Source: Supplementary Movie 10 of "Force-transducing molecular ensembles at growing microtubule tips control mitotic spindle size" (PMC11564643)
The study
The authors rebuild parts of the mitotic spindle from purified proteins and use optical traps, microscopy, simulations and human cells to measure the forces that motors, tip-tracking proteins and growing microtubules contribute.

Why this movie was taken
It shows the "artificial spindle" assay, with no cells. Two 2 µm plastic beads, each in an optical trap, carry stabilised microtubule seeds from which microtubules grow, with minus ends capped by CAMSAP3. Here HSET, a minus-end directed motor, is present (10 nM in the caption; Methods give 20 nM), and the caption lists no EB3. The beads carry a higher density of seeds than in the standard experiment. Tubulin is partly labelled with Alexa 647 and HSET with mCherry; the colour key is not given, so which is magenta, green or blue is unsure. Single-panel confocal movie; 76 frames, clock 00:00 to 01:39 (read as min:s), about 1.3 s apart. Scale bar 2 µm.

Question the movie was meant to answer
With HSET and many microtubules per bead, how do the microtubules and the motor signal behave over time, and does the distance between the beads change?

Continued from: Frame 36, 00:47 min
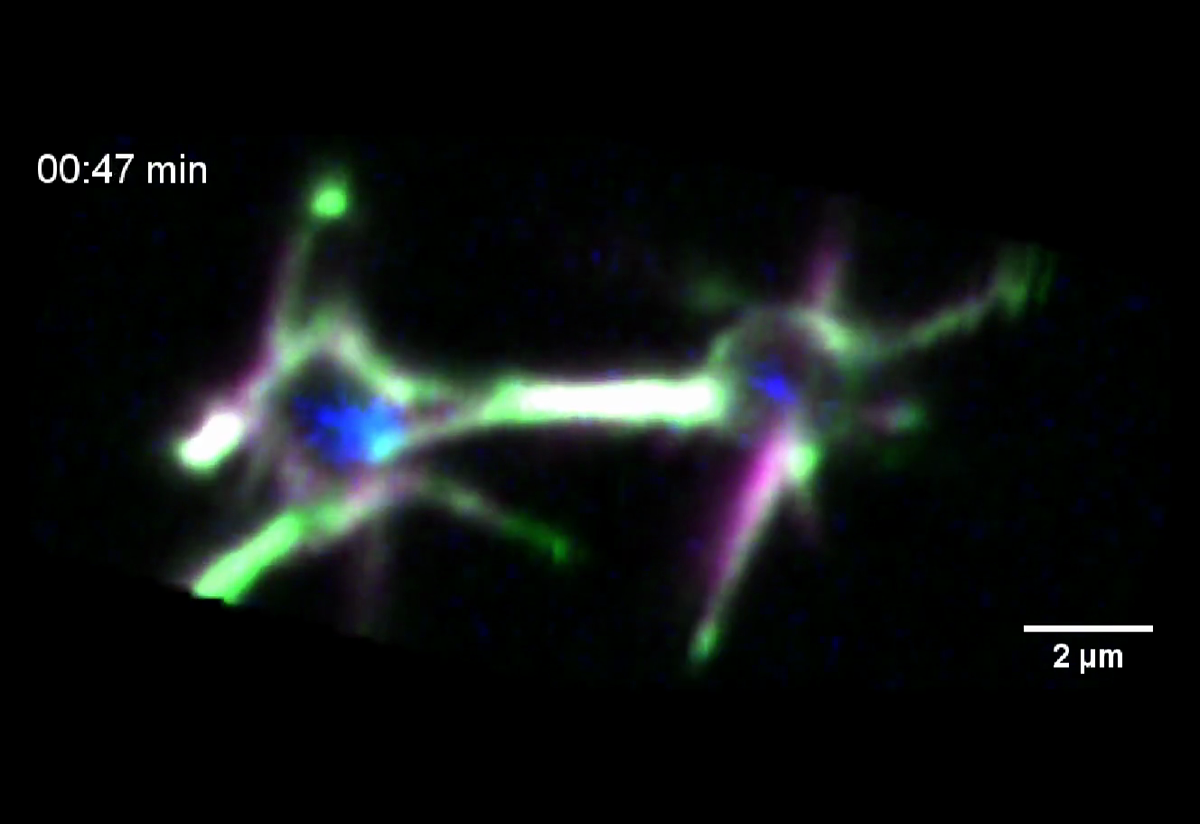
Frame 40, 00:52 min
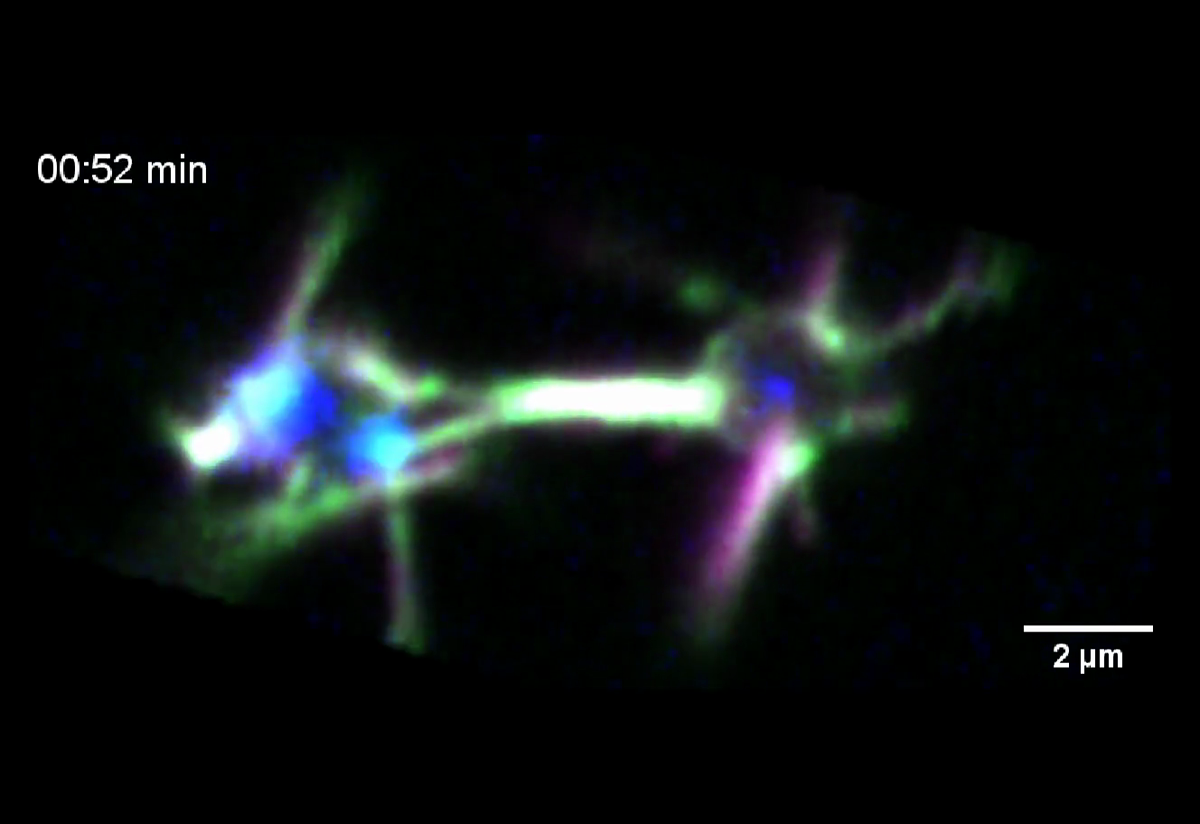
The left pole keeps tilting out of plane while its tether to the partner holds. Its arm beneath the gap fades back by about 1.5 µm as the arm pointing straight down sharpens, mostly by 00:51, and the thick lower outer bundle blurs by 00:52. These opposite, simultaneous changes suit one rotating body better than catastrophe in some arms and growth in others.

The third signal jumps about fivefold on the bead's outer flank at 00:49, forming a roughly 2 µm patch within about 1.3 s, while a spot near the bridge's root intensifies more gradually. The neighbouring arms barely turn at that step, and a faint haze of the same signal lies around the bead in that one frame. A labelled cluster drawn into the trap from solution therefore explains the patch better than tilt. This signal otherwise stays on the beads and off the arms, so it does not report motor on microtubules.

The bridge's dense core is about 4 µm long and stays nearly straight, with thin strands still reaching the left bead. The right bead barely turns. Spacing is about 7.1 µm, only slightly smaller than before, so HSET produces at most a slow approach here.

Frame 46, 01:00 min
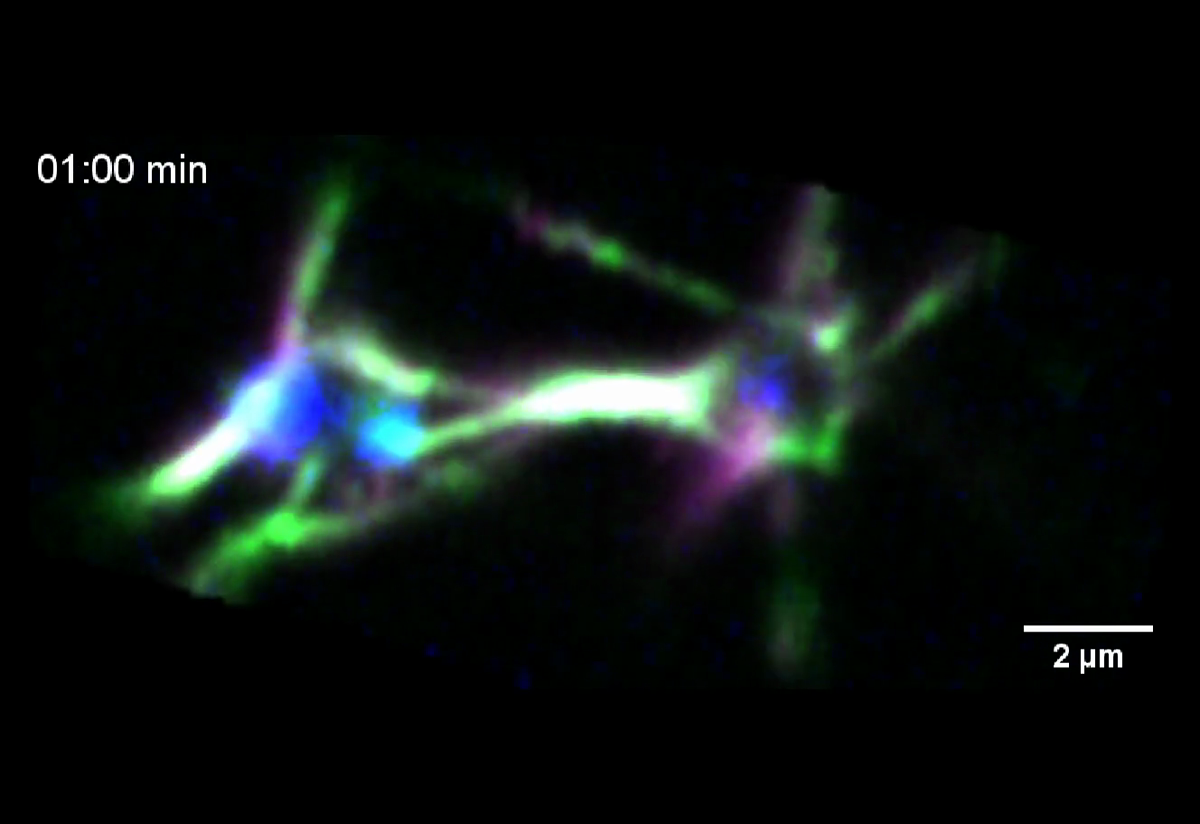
The main bridge now bends, so the link between the poles is no longer simply a taut tether. Its stout core is straight until 00:53, then bows by about 0.1–0.2 µm from 00:55. Counting the strand that slopes up from the left bead, the whole link stands about 0.3 µm out of line, much of it already present at 00:52. The right bead changes in the same step: its thick lower bundle blurs and foreshortens while a 3–4 µm arm above the gap sharpens. Rotation of a stiffly anchored root probably bends the bundle, though growth against a bead or HSET drawing the poles inward could add compression. My earlier reading of straightness as tension was therefore too strong, since bundle stiffness alone could explain it.

The left bead also keeps tilting. Its downward arm fades as the lower bundle refocuses, and its bright outer stub lengthens by about 1 µm in several seconds, too fast for plus-end growth. The bundle's recovery confirms that its blurring was not catastrophe. The third signal's patch persists on the bead.

Spacing is about 7 µm (6.8–7.2 by two ways of finding the outlines), so the beads now sit roughly half a micrometre closer than at the start without approaching further.

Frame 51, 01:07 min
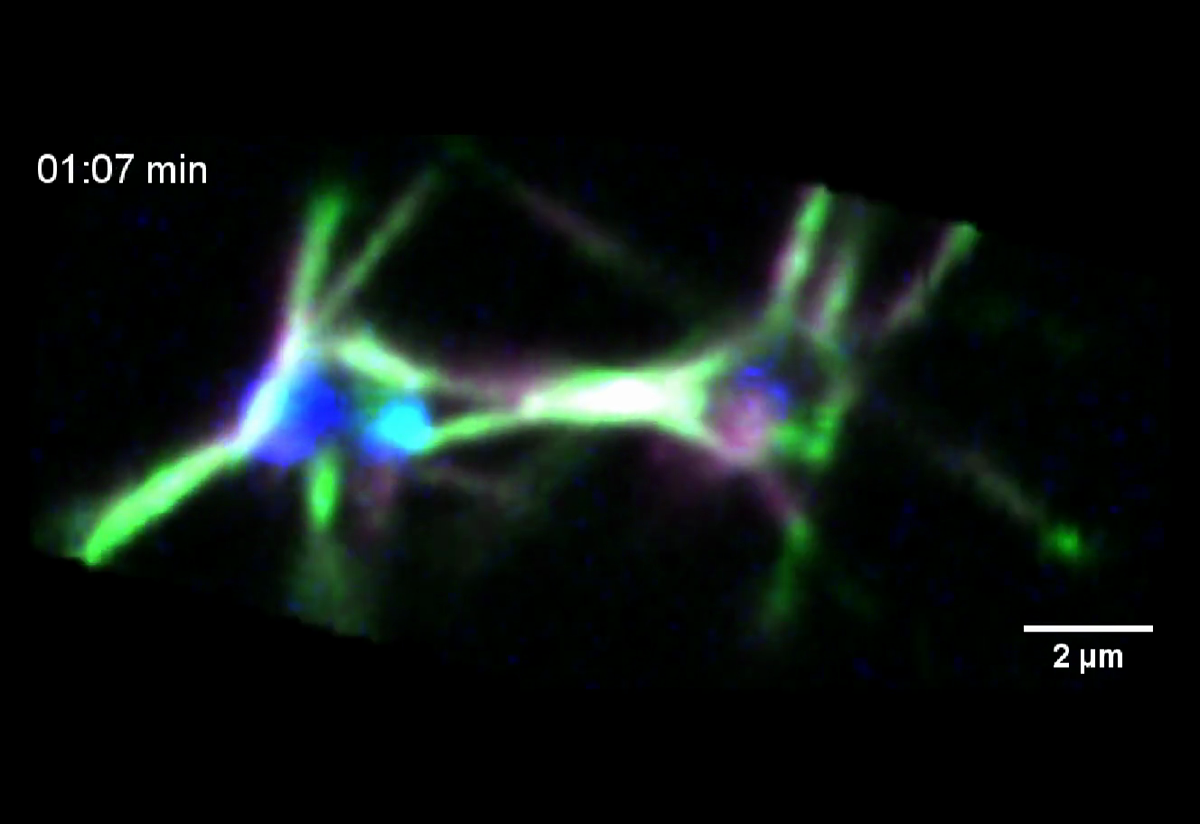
The left pole's lower bundle swings within one frame, between 01:01 and 01:03, while its upper arm and bright outer stub barely move. This looks less like whole-bead rotation than a local release. The bundle had pointed obliquely outward from a dense node, with a thin strand running toward the bridge. Now the node's short stalk points downward, the distal part is a blurred fan, and the strand no longer visibly reaches the node. HSET may have been crosslinking these filaments there before the contact gave way, although they may only have crossed in projection.

From 01:03 the outer bundle extends about 1.5 µm, too fast for plus-end growth. A blurred continuation already lay beyond its tip, so existing microtubules probably tilted into focus. The right bead tilts too: its upper arms sharpen while the one above the gap fades.

The bridge's arch flattens slightly and its right end splays into two strands around the bead, suggesting several attachments. The beads hold their closer spacing of about 7 µm (6.8–7.1), with no further step inward, so the inward shift is maintained rather than growing.

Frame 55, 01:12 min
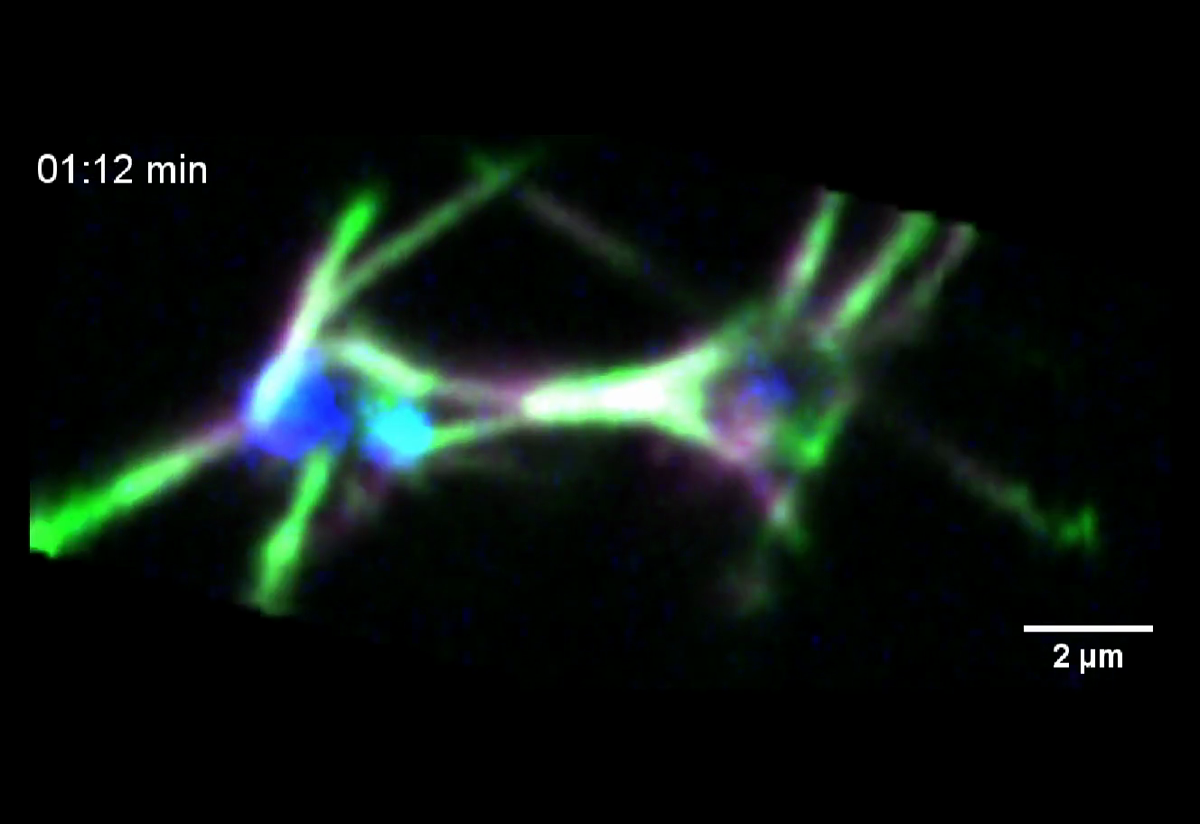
The left pole now turns largely as one body while its bridge to the partner holds. Its two upper arms, outer bundle and downward arm all swing in the same sense by roughly 10°, some more, mostly after 01:09. The bridge's two strands barely follow, so they probably hinge or slip at the bead surface, allowing rotation without release. The downward arm's blurred fan sharpens into a continuous bundle more than 2 µm long, so last time's fraying was at least partly defocus and the case for a local crosslink release is weaker, although HSET could also have re-zippered it.

In the outer bundle, both signals fade near the bead, one more strongly, while the far part stays bright. Tilt of the root is likeliest; simple minus-end-directed HSET walking would move motors inward instead. The bundle now reaches the field edge, so its length cannot report growth.

The dense core stays in place and its splayed end on the right bead persists. One of that bead's upper arms tilts into focus. Spacing stays near 7 µm (6.8–7.2), so this reorientation neither adds to nor relaxes the beads' closer position.

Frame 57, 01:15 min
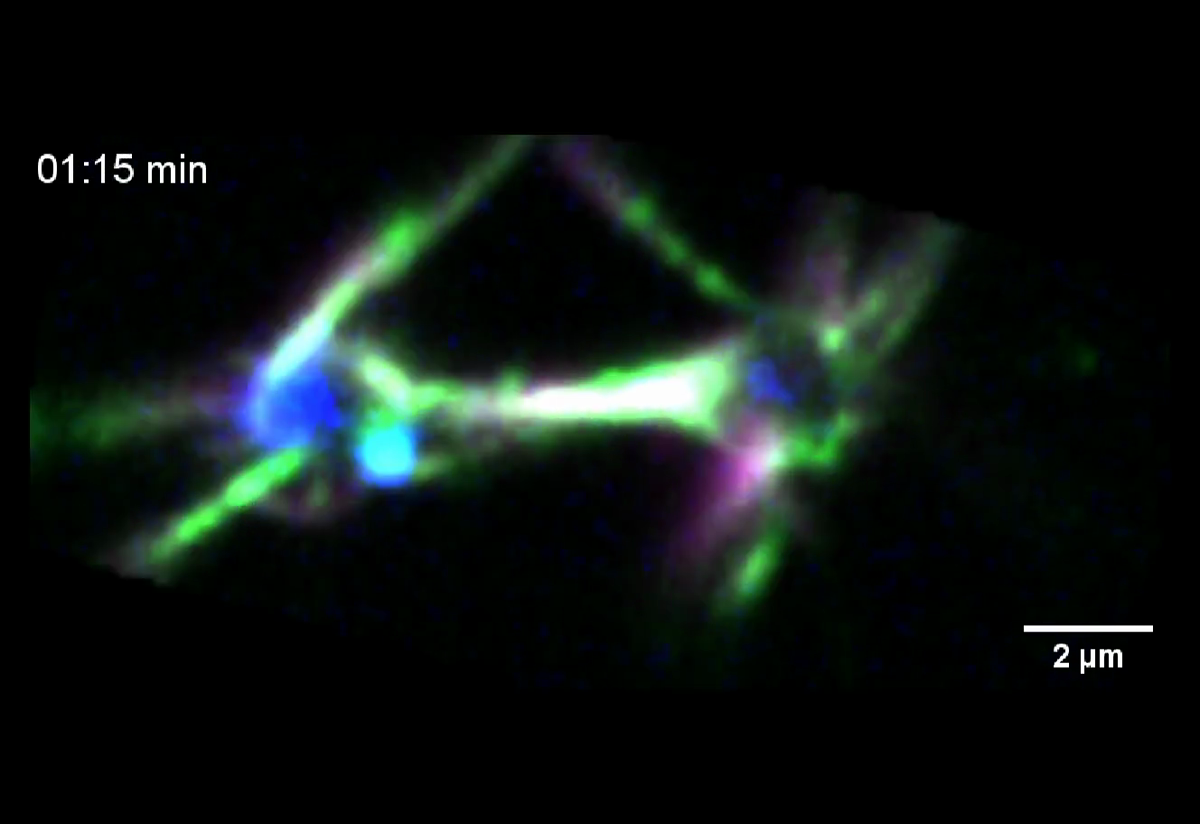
The bridge appears to give way partly, and the poles relax apart. In one step, between 01:13 and 01:15, the lower of the two strands tying the core to the left bead loses its connection and shrinks to a stub on the bright spot, while the upper strand holds. At the same moment the core's bow disappears and the bridge runs straight. The spacing, about 7 µm until then, rises to about 7.3–7.4 µm, mainly by an outward shift of the right bead. A tether that had been holding both beads inward against their traps would do this on losing a strand. HSET-crosslinked microtubules may therefore have borne that load, though the strand may also have tilted out of focus, and tilting limits the spacing to about 0.2 µm.

Both beads turn abruptly in the same step. On the left bead the thick upper arm, outer bundle and downward arm swing in one sense by roughly 15–40°, and the spot near the bridge's root shifts to match. The right bead's upper arms defocus while the arm above the gap sharpens. Sudden loss of a constraint explains the turn well, although flow or another shared disturbance could have moved both beads and broken the strand. A focus shift alone would not swing the arms. The unequal angles and the outer bundle's blurring show tilt as well.

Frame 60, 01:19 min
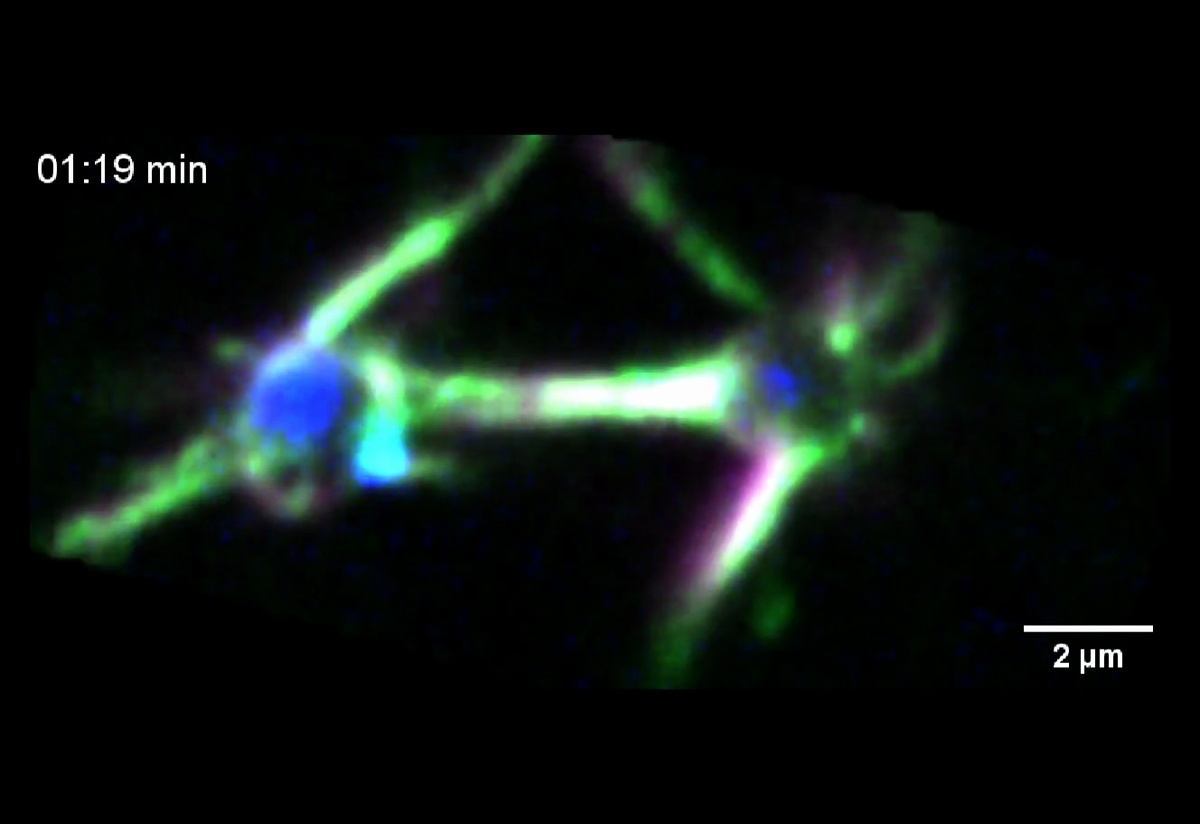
The poles keep reorienting around a bridge that stays attached to both, and they settle at a wider spacing. The centres move out from about 7.3 to about 7.6 µm by 01:19, close to their starting separation, as the bead outlines and the speckle inside the right bead all shift outward. This is what traps would do once the link between them carries less pull, although tilt could exaggerate it.

On the left bead, the downward arm swings outward progressively through 01:17, then loses its sharp root as a more diffuse bundle appears farther out. The upper arm turns about 10° in the same sense, and the spot near the bridge's root shifts to match. Bead rotation with tilt explains this best. The bridge's left end looks nearly continuous to the bead at 01:16–01:17, then opens again into loose strands by 01:19, so its apparent thickness there depends on orientation.

The right bead's lower bundle sharpens from a blurred stub to about 3 µm, mostly by 01:17. That is too fast for plus-end growth, so it probably tilted into focus, perhaps with HSET holding its microtubules together. On the far side, thin filaments curve into a hook, which suggests bending under thermal, flow or growth forces, though projection could contribute. The bridge's splayed right end narrows, consistent with rotation or HSET zippering.

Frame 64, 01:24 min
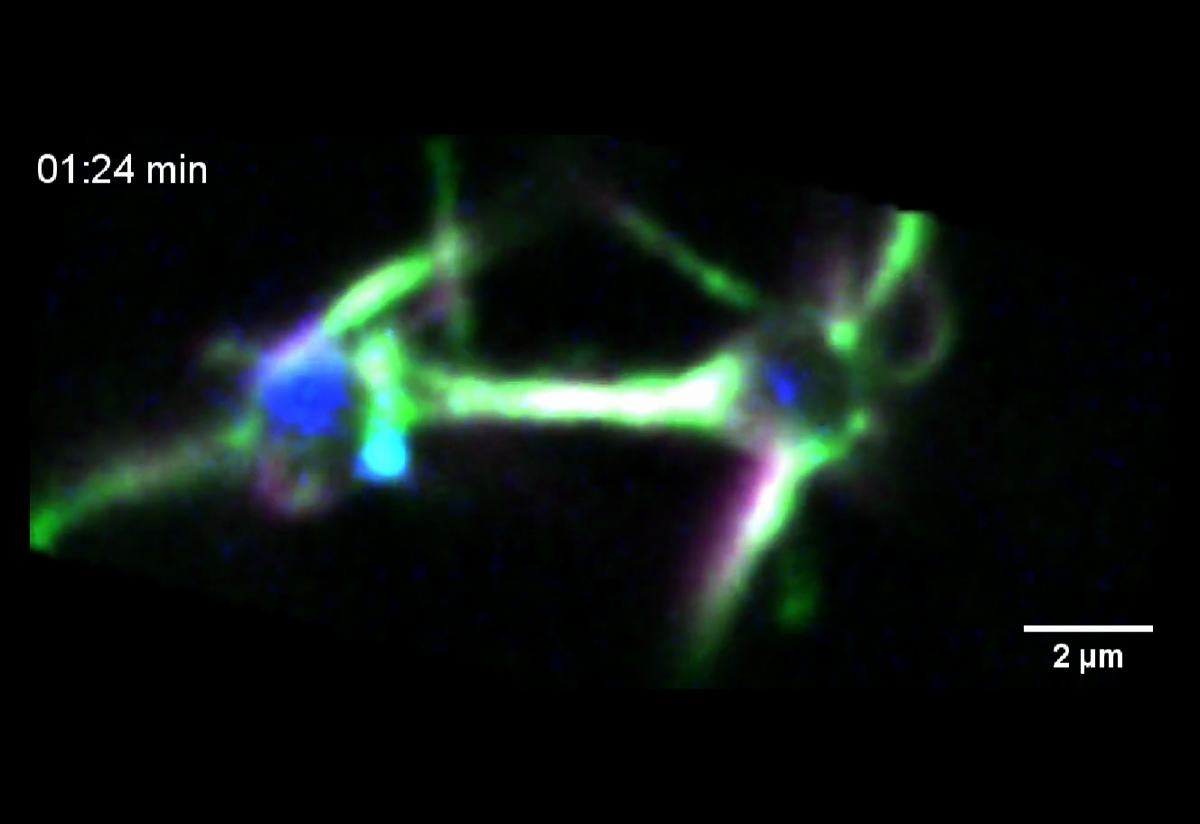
The bridge fills in toward the left pole. Two loose strands with a gap between them lie there from 01:19 to 01:21, then form a nearly continuous bundle by 01:23, extending the thick zone by about 1 µm in one step. That is too fast for plus-end growth or HSET walking, so existing microtubules came together or into view. The same stretch had looked continuous at 01:16–01:17 and then opened, so rotation into focus is at least as likely as HSET zippering. One signal dominates the new segment and the doubly bright core advances less, by about 0.6 µm, so this is not simply the core sliding leftward.

Both beads tilt meanwhile. The left bead's upper arm and outer bundle turn several degrees in the same sense. The arm's thin distal part fades along its length after 01:21, suggesting defocus more than catastrophe, as a separate filament sharpens across its tip. On the right bead, the arm above the gap thins while the outer upper arm becomes a stout bundle near the hooked filaments.

The beads stay about 7.5–7.7 µm apart, so even a more complete bridge brings no visible contraction.

